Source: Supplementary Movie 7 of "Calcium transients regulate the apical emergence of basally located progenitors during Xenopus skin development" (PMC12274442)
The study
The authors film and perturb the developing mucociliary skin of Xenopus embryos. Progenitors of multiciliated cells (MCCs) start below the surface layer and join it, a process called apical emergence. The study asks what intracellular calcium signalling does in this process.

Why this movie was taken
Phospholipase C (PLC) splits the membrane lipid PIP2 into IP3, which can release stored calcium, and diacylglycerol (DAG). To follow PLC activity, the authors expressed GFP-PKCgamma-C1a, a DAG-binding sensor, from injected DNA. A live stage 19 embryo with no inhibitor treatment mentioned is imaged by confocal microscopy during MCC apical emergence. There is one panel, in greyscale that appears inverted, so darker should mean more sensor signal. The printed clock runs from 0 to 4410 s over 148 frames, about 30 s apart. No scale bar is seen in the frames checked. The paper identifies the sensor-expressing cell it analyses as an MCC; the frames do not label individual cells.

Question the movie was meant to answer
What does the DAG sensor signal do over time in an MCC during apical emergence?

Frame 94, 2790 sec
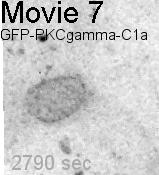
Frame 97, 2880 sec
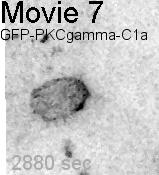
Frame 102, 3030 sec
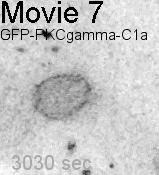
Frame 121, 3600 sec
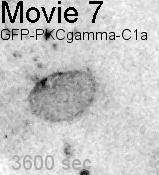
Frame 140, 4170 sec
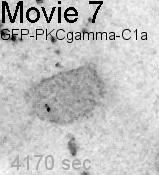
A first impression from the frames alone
A beaded DAG-sensor ring with a pale centre forms at the apical edge and becomes a compact patch within one frame. At 3510 s the sensor forms a closed ring of separate foci around a pale centre. By 3540 s it is a compact patch, and from 3600 s a clump sits on the nearby margin; at 3780 s the clump still shows small pale holes. DAG rings are known from macropinocytic and phagocytic cups in other cells. Possible readings are a circular ruffle or cup, a large vesicle fusing with the surface, or local membrane remodelling as the apical domain is built. A DAG-rich cup in an emerging MCC is not covered by the background. The ring is clear in only one frame, so this remains a hypothesis.

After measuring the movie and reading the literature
One-frame ring starts a lasting edge signal
In one frame of one movie, a reporter for a signalling lipid forms a closed ring about 3 micrometres wide at the edge of one emerging frog skin cell, and that edge then stays lit for about seven minutes; whether the ring is an uptake cup, a fusing vesicle, a fold or something lying on the cell cannot be told.

What is missing comes first. Nothing here tests what the ring is: there is no membrane marker, depth information, dextran or non-binding sensor, and no second movie with this sensor. The ring was seen in 1 of 148 frames, in 1 of 2 cells scored.

A multiciliated cell that joins the frog skin builds its outer surface while phospholipase C fires in pulses, reported here by a diacylglycerol sensor. The lead was that late in the movie the sensor draws a ring that becomes a patch, perhaps an uptake cup.

The ring is in the pixels. At 3510 s a closed, pale-centred ring roughly 3 micrometres wide stands just inside the left end of the cell. Its score, 42.4, beats every other frame (next 27.7), other positions in the cell (at most 19.8), the second cell (at most 25.2) and 400 random arrangements of foci.

A collapse is not shown. Thirty seconds later the patch lies where the ring's outer wall had been, and the faint arc beside it is within noise. So are the later 'holes'.

The same end of the cell then stays lit until 3900 s and is dark in the next frame. That is long for this cell's later pulses, but the activity at the start of the movie lasted as long. The episode began with a pulse that lit the opposite margin one frame before the ring. In its last three frames the surrounding cortex was brighter than the other side; in the ring frame it was not, and in between the difference was small or absent. I infer, at about 55%, a sensor hotspot in this cell's own cortex. A particle on the cell is the main rival, since small dark dots cross the same cell minutes later.

A cup fits poorly. In macrophages, the nearest case I opened, diacylglycerol peaks after the ruffle closes; here a bright ring comes first and the signal stays at the edge.

The paper does not mention the ring in the passages read. The Fig. 4A stills stop at 39 minutes. The Fig. 4B kymograph, though labelled 39 minutes, matches the entire 73.5-minute movie by eye and carries the clump as an uncommented black mark. Supplementary Fig. 6, on phospholipase C, has no sensor data.

What remains is one real frame with an unknown structure, opening a hotspot that the paper already plots.

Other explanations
1. Particle, debris or cell fragment on or beside the cell, about 20%. For: very dark small mobile dots cross the lower margin and lie outside the cell in frames 133-142, and a rod appears at 148; the clump moves and is clipped black like them; a faint grey blob lies just outside the margin in frame 120. Against: stays at the cell edge 14 frames, starts during a pulse, cortex brighter around it in 129-131.
2. Macropinocytic or circular-ruffle cup, about 10%. For: closed ring of about 3 um; DAG rises at forming macropinosomes in macrophages. Against: next-frame signal at the outer wall, no inward vesicle seen, a 7 min stay at the margin, and in macrophages the DAG peak comes at least 40 s after ruffle closure.
3. Large vesicle at or fusing with the surface, about 10%. For: pale-centred ring. Against: no vesicle tracked before or after.
4. Chance foci, compression or noise, about 5%. For: one small compressed frame with bright specks near the right margin. Against: score far above controls and null.

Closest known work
PMC4310286 (opened in passages) is the nearest for the ring: a C1delta DAG probe at forming macropinosomes in macrophages. Same: DAG probe on a curved micron-scale structure. Differs: cell type, phase-contrast proof of a macropinosome, DAG peak at least 40 s after closure.
PMC12274442 (source, opened in passages): same movie; pulses reported, clump visible in Fig. 4B, ring not mentioned.
PMC11942550 (opened in passages): calcium bursts and PLC/IP3-dependent apical actin in Xenopus multiciliated cells; no DAG sensor or ring in the passages read.
PMC5481797 (circular dorsal ruffles) and PMC4686765 (secretory vesicle fusion): abstracts only, not opened.
Left as new: one ring-shaped sensor pattern in one frame of one emerging cell.

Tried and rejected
Duplicate frames or focus change: none. Random foci: rejected by the blob null. Ring persisting, shrunken, in frame 119: within noise. Holes in the frame-127 clump: within noise. A ring in the second cell: none comparable. Hotspot as uniquely long: rejected, the opening activity lasted 15-16 frames. Independent particle: not excluded. Dark-spot count outside the cell: confounded by neighbouring puncta, undecided. Calcium, membrane and actin movies as replicates: other reporters, not a test.

